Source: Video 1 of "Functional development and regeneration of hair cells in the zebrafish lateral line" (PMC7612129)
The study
The authors use electrophysiology, two-photon imaging and immunostaining in living and fixed larval zebrafish to follow how lateral line hair cells and their afferent nerve fibres work during development and after hair cells are killed with copper.

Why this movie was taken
It belongs to the basic description of the normal lateral line, before any copper treatment, and accompanies recordings of afferent nerve activity. It shows a posterior lateral line hair cell in a Tg(Brn3c:GAL4);Tg(UAS:iGluSnFR) fish, imaged by two-photon microscopy with no stimulus described. The related figure uses a 4-day-old larva; the movie's own age is not stated. Green is iGluSnFR, a glutamate sensor expressed by the hair cell, brighter when glutamate rises. In the figure, signals were measured at the synaptic pole and, for reference of noise, at the neck of the cell. The movie opens with a text card, then a single panel with a clock in seconds (last reading 64.948 s). Scale bar 5 µm. The paper does not explain the white arrow.

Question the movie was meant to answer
Does the glutamate sensor signal of an unstimulated hair cell change over time, and if so, where on the cell?

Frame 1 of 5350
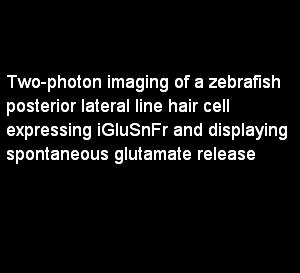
The lateral line hair cell is a mechanoreceptor in a neuromast on the fish's skin. Its apical hair bundle projects into a cupula, and its base contacts afferent nerve fibres. Water motion that deflects the bundle opens mechanotransduction channels and depolarises the cell. In zebrafish hair cells, CaV1.3 calcium channels beneath the ribbons at the base then admit calcium, and vesicles release glutamate onto the afferent. Other work shows that some transduction channels stay open at rest, so the membrane sits near the calcium channels' activation range and vesicles can fuse without a stimulus; this drives spontaneous afferent firing.

The hair cell here carries iGluSnFR on its own surface, so the sensor should brighten where glutamate reaches the outside of the membrane. Release at ribbons predicts brief, local rises at the synaptic pole with little change at the neck, whereas movement or focus drift would tend to change both. The sensor reports glutamate outside the cell, not calcium or afferent spikes, and a neighbouring cell's release could contribute.

No cell is visible yet: the opening card states that the cell releases glutamate spontaneously, but its resting state and any release remain to be seen.

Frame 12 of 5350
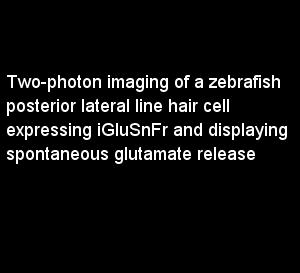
The hair cell is still out of view: the opening card has not changed, so this interval carries no information about glutamate release, resting sensor brightness or the state of the synapse. The card's statement that the cell releases glutamate spontaneously remains the authors' conclusion, to be tested once the cell appears. The first thing to establish then is the resting iGluSnFR level at the synaptic pole and at the neck, because a cell with steady release at rest could already have a raised baseline at its base, and uneven sensor expression could produce the same pattern. Only changes over time, confined to the base, would separate the two.

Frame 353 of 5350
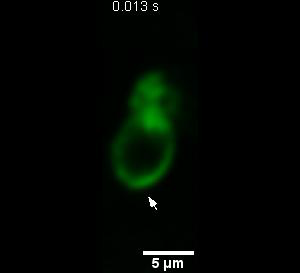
The hair cell is now in view at the start of the recording (0.013 s), and iGluSnFR outlines a flask-shaped cell about 11 µm long, with a narrower neck and a rounded base about 6 µm wide. The dark interior of the base is probably mostly nucleus, which excludes a membrane-targeted sensor and leaves a thin rim of plasma membrane and cytoplasm around it. The strong signal in the neck, just above the nucleus, is probably sensor held in the endoplasmic reticulum and Golgi, where it cannot see glutamate at the synapse; this makes the neck a useful reference.

Along the rim, the sensor is brighter at the basal pole, near the arrow, than on the sides. Ribbon synapses sit in this part of hair cells, so ongoing resting release could raise the signal there, but more sensor or more membrane in the focal plane would look the same. This single time point sets the starting pattern and does not yet show a release event.

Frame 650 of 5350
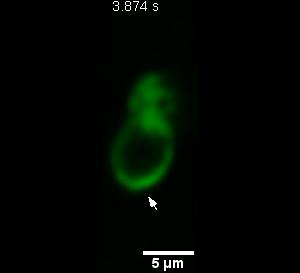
The unstimulated hair cell probably releases glutamate at its base in short, irregular bouts. iGluSnFR along the basal rim peaks at 0.25 and 0.83 s, is raised on and off from 1.2 to 1.8 s, is low from about 2.2 to 2.8 s, rises again from 2.9 to 3.2 s, falls by 3.3 s and at 3.874 s stands about 50% above its quiet level, in an arc near the arrow. The neck flickers by only 2 to 3% about a slow decline that looks like sensor bleaching, so excitation noise or a general change in sensor level cannot explain swings of tens of percent at the base.

Many of these rises and falls take only 0.12 to 0.25 s. In other work, a single-vesicle iGluSnFR signal decays with a time constant of 30 to 50 ms (PMC6325263), so the separate rises are probably separate fusion episodes. The arc could reflect several ribbons or glutamate spreading from one.

Even when quiet, the base is about 1.4 times as bright as the wall on the arrow's side and 1.8 times as bright as the far wall, so part of the asymmetry is probably sensor distribution, membrane geometry or steady low release.

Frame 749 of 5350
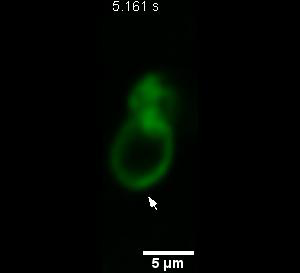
The hair cell probably releases glutamate again in a brief bout at its base, which makes spontaneous release more convincing than before. The basal iGluSnFR signal seen at 3.874 s has fallen by 4.108 s, recovers only slightly at 4.342 s and is low at 4.576 s. It then jumps at 4.693 s along a short stretch of rim near the arrow, and is low again by 4.927 s. The neck stays nearly steady and the cell's outline does not shift, so movement, focus or excitation changes are poor explanations.

Repeated rises in the same part of the base fit fixed ribbon sites, where calcium entry at the resting potential would trigger irregular vesicle fusion. The quick fall fits glutamate diffusing away and being taken up, probably by supporting cells as in other hair cell organs, followed by sensor unbinding. The signal cannot show how many vesicles or ribbons took part, or whether the afferent fired.

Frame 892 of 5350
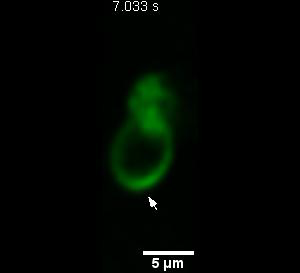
The hair cell probably releases glutamate at its base in a burst of separate short bouts, then again after a lull. Basal iGluSnFR is at its quiet level at 5.161 s, jumps to more than 50% above it by 5.28 s, stays partly raised to 5.512 s, dips at 5.63 s, jumps back at 5.746 s and is down by 5.98 s. It reaches its floor at 6.33 s, holds at about 20% from 6.45 to 6.8 s, and climbs to another peak at 7.033 s along an arc beside the arrow. The neck does not follow these changes. The cell drifts by only about 0.2 µm meanwhile, too slowly to make such jumps.

The dip at 5.63 s suggests that vesicle fusion slackened and resumed rather than continuing in one long bout. Small swings in resting membrane potential could cluster fusions this way by changing how often CaV1.3 channels open. In other work, resting release sustains afferent firing that bundle deflection can raise or lower. Release from a neighbouring hair cell, or slight cupula motion driving this one, remains possible.

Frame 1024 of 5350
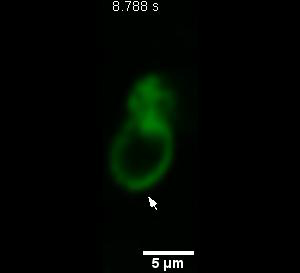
The hair cell probably ends one bout of glutamate release, starts a stronger one almost at once from the same part of its base, then winds down through two small bouts to quiet. Basal iGluSnFR drops between 7.033 and 7.267 s, jumps by 7.384 s to about 60% above its quiet level, the highest so far, is still high at 7.50 s and is mostly down by 7.618 s. Smaller rises at 7.852 and 8.203 s reach about 35%, and the base is at its floor by 8.67 s. The neck changes little.

Release returning to one stretch of membrane fits ribbons that hold vesicles next to CaV1.3 channels. The larger bout following so closely makes vesicle depletion a poor explanation for the first drop. In other work, spontaneous firing of lateral line afferents also lacks the pattern expected if depletion paced release (PMC6173758).

At 8.788 s the quiet base is still about 1.3 times as bright as the wall on the arrow's side and nearly 1.8 times as bright as the far wall. Sensor distribution or membrane geometry, or continuous low-level release, could set this remainder.

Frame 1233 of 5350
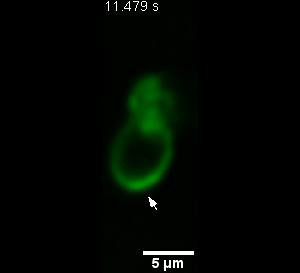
The hair cell probably releases glutamate in two separate moderate bouts, rests apart from one small event, then produces its strongest bout so far. Basal iGluSnFR peaks at 9.256 s, is back near its quiet level by 9.49 s, rises again at 9.84 to 9.96 s and fades by 10.19 s. It is at its floor around 10.5 s, blips upward at 10.78 s, and is flat from 10.89 to 11.24 s. It then jumps by about 65% within 0.12 s and at 11.479 s stands about 75% above its quiet level, while the neck does not follow.

The low at 9.49 s shows that release stopped and restarted rather than tapering. The abrupt jump suggests many vesicles fusing within about a tenth of a second, and shows that the base can still respond fully after earlier activity, which argues against lasting vesicle depletion. The neck has dimmed by roughly a tenth since the start, so the sensor is slowly bleaching, but enough remains to report a large event. The broad arc suggests several ribbons active together, as a shared small depolarisation opening CaV1.3 channels would produce, but glutamate spreading from one or two ribbons could also light it.

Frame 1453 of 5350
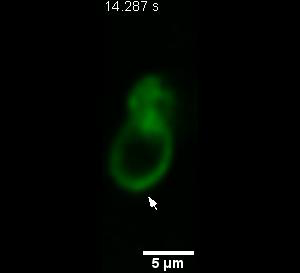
The hair cell probably stays active for almost three seconds, releasing glutamate in a rapid train of bouts from the same part of its base before it quietens. Basal iGluSnFR falls by about half within 0.12 s after 11.479 s, then peaks again at 11.83, 12.18, 12.415, 12.883, 13.58 and 13.94 s, most of them 55 to 65% above its quiet level. Between peaks it dips, as at 12.06 and 13.12 s, without reaching its floor, and only by 14.287 s is it low. The neck does not rise with these peaks.

The return of nearly full peaks within fractions of a second means that vesicles remained ready, so the dips more likely reflect fewer CaV1.3 openings than emptied ribbons. In other work, after a 10 s saturating stimulus, release from these cells recovers with a time constant of about 2.5 s (PMC7612133), much slower than the recovery between these peaks. A sustained, small depolarisation could keep the train going. The failure to return fully to the floor between peaks suggests that some fusion continued throughout, or that glutamate had not fully cleared.

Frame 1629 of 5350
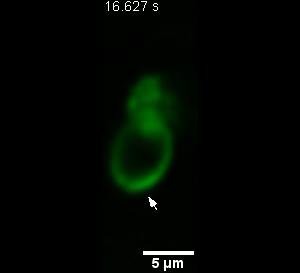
The hair cell probably stays nearly quiet at its base for almost two seconds, then releases glutamate in a strong bout that persists. After the last peak at 13.94 s, basal iGluSnFR is low by 14.287 s and remains so to about 16.05 s, apart from small rises of about 25% at 15.2 and 15.8 s, making this the longest lull so far. The rise at 15.808 s is confined to a stretch of rim about 1.5 µm long. From 16.17 s the signal is at least 40% above its quiet level along a wider arc, and is about 60% above at 16.627 s. The neck does not brighten with it.

Glutamate crosses a few micrometres in well under half a second, and the small rise had faded before the large one began, so the wider arc probably reflects new and more frequent vesicle fusion, perhaps with more ribbons taking part, rather than slow spread from the early pulse. A small depolarisation that opens more CaV1.3 channels could do this. The lull may also have let ribbons refill, but the sensor cannot show vesicle stocks.

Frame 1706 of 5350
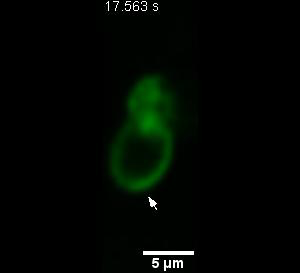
The hair cell probably ends one bout of glutamate release, goes quiet for a moment, and fires off a second, shorter bout from the same part of its base. Basal iGluSnFR is still high at 16.744 s, falls by half in 0.12 s and reaches its quiet level by 17.095 s. It jumps by 17.329 s along a short stretch near the arrow, remains raised at 17.446 s and has mostly faded by 17.563 s, while the neck stays nearly steady.

The last fall takes only about 0.12 s, so glutamate clears and the sensor recovers quickly once fusion slows. Bouts that stay high for longer therefore probably need continuing fusion. The quick return suggests that the ribbons still had vesicles ready, so the pause more likely reflects fewer CaV1.3 openings than depletion, though a different ribbon nearby could have supplied the second bout.

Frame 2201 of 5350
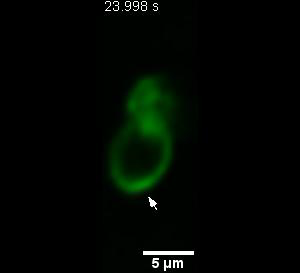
The hair cell probably keeps releasing glutamate at its base in irregular bouts, with no sign of running down. Basal iGluSnFR peaks at 18.03 s, returns to its floor by 18.5 s, then jumps within 0.12 s to about 65% above its quiet level at 18.733 s. Smaller bouts follow at 20.02 and 20.839 s, then about 0.8 s of quiet. From 21.892 s the cell enters a busier spell, with peaks at 21.9 to 22.1, 22.71, 23.41 and 23.998 s. The neck does not share these changes.

The quiet between 20.839 and 21.892 s shows that these are separate bouts. All are centred on nearly the same part of the pole, within about 0.4 µm, as expected of fixed ribbon sites, although the blur of the image would hide a switch between close neighbours. Peaks this late are as large as most early ones relative to the quiet level, even though the whole sensor signal is slowly fading. This suggests that vesicle resupply keeps pace with resting release, as a synapse sustaining spontaneous afferent firing would need, though firing itself is not seen here.

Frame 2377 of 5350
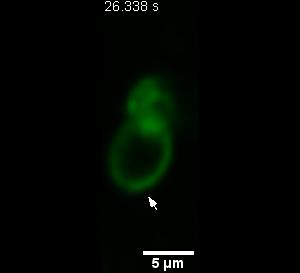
The hair cell probably lets one bout of glutamate release fade into irregular weak activity, then releases just as strongly again before its base goes quiet. Basal iGluSnFR is nearly 60% above its quiet level at 23.998 and 24.12 s and falls by 24.35 s. It wavers between about 15 and 40% from then to 25.52 s. It jumps at 25.64 s to about 60%, in an arc centred on the same part of the pole, remains at about 40% through 25.987 s and is gone by 26.22 s. The neck does not follow.

The second strong bout matches the first in size and place, so the same ribbons may have supplied both, and vesicles were still available after two seconds of activity. The weak wavering between them suggests scattered vesicle fusion as CaV1.3 channels open by chance, while each strong bout probably needs many fusions close together. The 0.4 s tail after 25.64 s outlasts the sensor's own recovery, so fusion probably continued at a lower rate before it stopped.

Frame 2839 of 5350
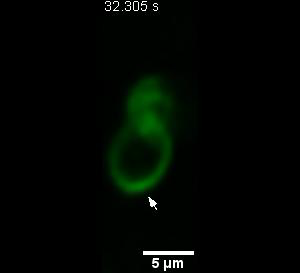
The hair cell probably stays quiet at its base for about two seconds, the longest lull so far, then resumes glutamate release abruptly and ends in one of its stronger bouts. Basal iGluSnFR stays within 17% of its floor from 26.338 to 28.327 s. It jumps to nearly 60% above it at 28.44 s, with further bouts at 28.80, 29.380 and 29.96 s, the last remaining about 40% up at 30.316 s. A smaller one follows at 30.67 s, then a quiet second around 31.369 s, a modest rise at 31.84 s and a strong arc at 32.305 s that outshines the neck.

The neck has dimmed smoothly by about a quarter since the start, as bleaching sensor would. Bleaching could not brighten the base.

In other work, lateral line afferents switch between faster and slower spontaneous firing even when mechanotransduction is abolished, and fluctuating calcium channel opening in the hair cell is one suggested cause (PMC6173758). A lull like this, ended in a single step, fits such switching, but refilling of ribbons or a small hyperpolarisation would look the same.

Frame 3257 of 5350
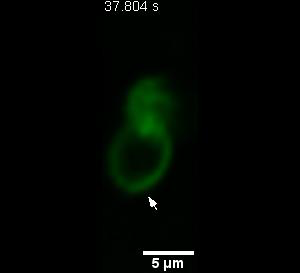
The hair cell probably produces a run of strong bouts of glutamate release, interrupted by short lulls, before its base goes quiet. Basal iGluSnFR peaks at 32.42 and 32.89 s, dips at 33.241 s, then rises again to about 70% above its quiet level at 33.47 s and stays high to 33.7 s. It is at its floor around 34.177 s. Further peaks of 60 to 70% follow at 34.8 to 34.9, 35.7 to 35.8 and 36.98 s, with a low just before the last, and the base is quiet from about 37.45 to 37.804 s. The neck does not rise with them.

Several strong bouts within five seconds show that the ribbons were not emptied by any one of them, so the half-second lull near 34.2 s is better explained by fewer CaV1.3 openings than by depletion. The slow fall from 35.82 to 36.6 s, with the signal held near 40% for much of it, suggests continued fusion at a lower rate. In other work, one afferent neuron contacts several hair cells of the same orientation (PMC5935481), so irregular release from each cell would be pooled into its spontaneous firing.

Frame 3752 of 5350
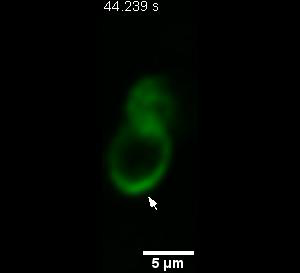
The hair cell probably releases glutamate in small bouts, falls quiet, builds into a half-second run of activity, and after smaller events produces the largest bout so far. Basal iGluSnFR rises modestly at 38.27, 39.09 and 40.26 s and is at its floor from 40.6 to 40.963 s. It climbs from 41.1 to 41.66 s, dips, peaks again at 42.016 s and is down by 42.25 s. After a smaller rise near 43.0 s it returns to its floor at 43.66 s, then climbs to about 85% above it at 44.239 s. The neck shows no matching rises.

At 40.963 s the base is only about a tenth brighter than the wall on the arrow's side but half again as bright as the far wall. During strong bouts it is about twice and 2.7 times as bright as these walls, so glutamate accounts for much of the asymmetry then, on top of a fixed difference or continuous low release.

The large bout is centred on the same part of the pole as earlier ones, which suggests more fusion at the usual ribbons rather than a different set.

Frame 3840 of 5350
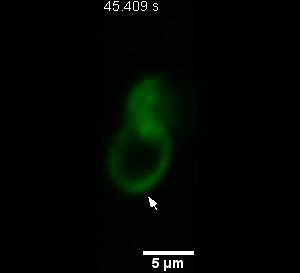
The hair cell probably winds down its largest bout of glutamate release gradually, over about 1.2 s. Basal iGluSnFR falls from about 85% above its quiet level at 44.239 s to 70% at 44.356 s, 55% at 44.590 s and 35 to 40% at 44.824 s. It lingers there through 45.175 s and drops to about 15% at 45.409 s. The neck shows no matching fall.

After the bout near 17.4 s, the signal mostly vanished in about 0.12 s, so so slow a decline suggests that vesicles kept fusing at a falling rate, as a partial closing of CaV1.3 channels or partly depleted ribbons would produce. Slower clearance of a larger glutamate load could also contribute.

The extra signal shrinks a little sooner on the wall away from the arrow than on the arrow's side. Ribbons on that side may have stopped earlier, or the edge of a shrinking glutamate cloud may have dropped out of the sensor's range; the difference is small and the movie cannot separate these.

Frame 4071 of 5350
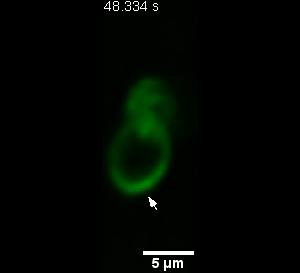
The hair cell probably stays nearly quiet at its base, makes two moderate bouts of glutamate release, then builds through larger ones into a strong bout. Basal iGluSnFR is at or near its floor from 45.53 to 46.11 s, rises to about 40% above it at 46.345 s and is low again by 46.7 s. A second moderate rise at 47.28 s is gone by 47.63 s. It then jumps to about 60% at 47.98 s, dips at 48.10 s and reaches nearly 80% at 48.334 s, along an arc extending part way up both walls. The neck stays steady, so a general brightening cannot explain this.

The full returns to quiet show that the build-up is a series of bouts of increasing size, not one continuous climb. Rising CaV1.3 activity could make fusion more frequent and recruit more ribbons, although wider spread of more glutamate from the same ribbons would look similar. A strong bout about 4 s after the one at 44.239 s shows that any vesicle depletion was short-lived, but not whether it caused the lull.

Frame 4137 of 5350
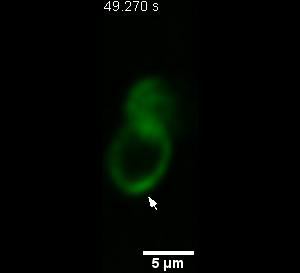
The hair cell probably ends its strong bout of glutamate release quickly, then resumes more modestly from a smaller part of its base. Basal iGluSnFR falls from nearly 80% above its quiet level at 48.334 s to about 50% at 48.451 s and 25% at 48.685 s, without reaching its floor. It is back at 40 to 50% from 48.802 to 49.036 s, dips at 49.15 s, and rises again at 49.270 s on a stretch of the low pole under 2 µm long. The neck shows no matching fall and recovery.

The bout loses two thirds of its signal within about 0.35 s, so even a large glutamate load seems to disperse fast. This makes slow clearance a weaker explanation for the moderate tail after 44.239 s and favours continued vesicle fusion there.

The quick return suggests that some vesicles remained ready, with release resuming as CaV1.3 channels opened again. Its narrower extent at 49.270 s could mean fewer active ribbons, perhaps because others were still refilling, or simply less glutamate spreading from the same ones.

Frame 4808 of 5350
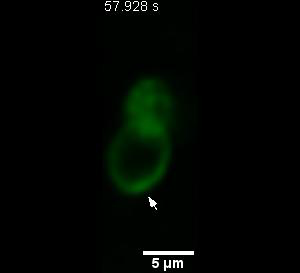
The hair cell probably keeps releasing glutamate at its base, in a strong bout, a lull, a busy spell of almost three seconds and then more scattered bouts. Basal iGluSnFR peaks at 49.39 s, about 65% above its quiet level, and is near its floor from about 49.86 to 50.79 s. From 50.9 to 53.7 s it is raised for most of the time, with peaks of about 55% at 51.84, 52.1 to 52.2, 52.55, 53.25 and 53.48 s. After quiet near 54.2 s and at 55.003 s, single bouts follow at 55.35, 55.70, 56.29 and 57.81 s, the first nearly as large as those before, and the signal is modest at 57.928 s.

The neck does not follow these swings, and its slow fading continues, so the late basal signal is not a general brightening. At 50.674 s the quiet base is about 1.2 times as bright as the wall on the arrow's side and 1.6 times as bright as the far wall.

In other zebrafish work, most hair cells in a neuromast are synaptically silent when stimulated (PMC5895622), so this is probably one of the active ones, although that work tested stimulated rather than resting release.

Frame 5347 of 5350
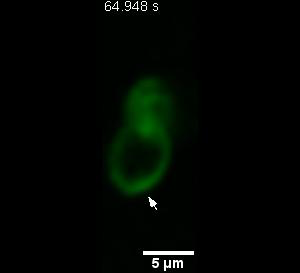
The hair cell probably goes on releasing glutamate at its base to the end of the recording. Basal iGluSnFR peaks at 58.28 s, is at its floor from 59.098 to 59.45 s, rises modestly at 59.68 s and is low again from 60.5 to 61.1 s. It jumps to about 65% above its quiet level at 61.438 s, stays near 50% to 61.9 s, peaks more weakly at 62.37 s, is nearly quiet from 63.0 to 64.25 s and is raised by 25 to 40% from 64.36 to 64.948 s.

Across the recording, the unstimulated cell's signal rises and falls irregularly at the synaptic pole, reaching its peaks at nearly the same place each time. The neck shares none of these swings but fades smoothly by over a third, with weaker fading in the side walls, as bleaching would produce. Relative to its quiet level, the base is on average about equally active early and late, so release does not visibly run down. This fits ribbons that are continually restocked and release as resting CaV1.3 openings fluctuate, which could supply the afferent's spontaneous drive. Neither calcium entry nor afferent firing is seen here, and a neighbouring cell's glutamate or slight bundle motion could still contribute.

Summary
A lateral line hair cell turns bundle deflection into glutamate release onto afferent fibres. In other work, some transduction channels stay open at rest, so CaV1.3 channels near the ribbons occasionally open and vesicles fuse without a stimulus. Here, iGluSnFR at the base of one unstimulated cell rose and fell irregularly for about 65 s, which probably reports such release. Sampled every 0.12 s, the base shows about 70 separate rises, roughly one per second, and faster events may be hidden between samples. Bouts were present from the first second. The largest, 65 to 85% above the quiet level, came near 11.5, 16.7, 18.7, 32.4, 33.5, 35.8, 44.2, 48.3 and 61.4 s. Activity was nearly continuous from 11.4 to 14.2 s and from 50.9 to 53.7 s. The longest lull, about 2 s, ran from 26.3 to 28.3 s. Many rises and falls took only about 0.12 s, so release can start abruptly and glutamate can clear quickly. Average activity was about the same early and late, so vesicle resupply probably kept pace. Calcium, membrane potential and afferent firing were not seen.

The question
Yes: the signal changes over time, at the synaptic pole near the arrow, and the neck does not share the changes. The base varies by about 19% around its mean while the neck flickers by 2 to 3%, and the two are almost uncorrelated. The basal arc is bright at 7.033 s (frame 892), weak at 17.563 s (frame 1706), brightest at 44.239 s (frame 3752) and moderately raised at 64.948 s (frame 5347). The neck fades smoothly by over a third, and the cell drifts by about 0.4 µm, mostly in the first 10 s. Bleaching and focus therefore affect slow comparisons, but cannot explain fast changes confined to the base. The quiet base stays about 1.3 times as bright as the wall on the arrow's side and 1.7 times as bright as the far wall, so any steady release is not separable from fixed sensor distribution. The movie answers when and where clearly. It answers the cause only partly: local release is likely, but a neighbour's glutamate or slight bundle motion remains possible.

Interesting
Release comes in bouts, but its memory is short: the basal signal resembles itself for about half a second and hardly beyond. Lulls of up to 2 s are longer than independent samples would give, yet only borderline once half-second runs are kept together, so slower clustering is unproven. In other work, lateral line afferents switch between faster and slower spontaneous firing even without mechanotransduction, which fits fluctuating calcium channel opening better than depletion (PMC6173758). A longer recording with simultaneous calcium imaging or patch recording, and a CaV1.3 block with isradipine, would test it.

Strong rises are centred on the same part of the pole throughout, varying by only about 0.2 µm with no trend. Fixed ribbon sites explain this well, and I am fairly sure of the constancy. The blur of the image cannot show whether one ribbon or several close ones are active. Fast volumetric imaging with labelled ribbons would test it.

The signal decays differently between bouts: it is mostly lost in about 0.12 s near 17.5 s, but takes about 1.2 s to fade after 44.2 s. Continued fusion seems likelier than slow clearance, since the similar bout at 48.3 s lost two thirds of its signal within about 0.35 s; I am moderately sure. Blocking glutamate uptake should lengthen every decay if clearance sets it, whereas calcium imaging should show prolonged entry if fusion continues.

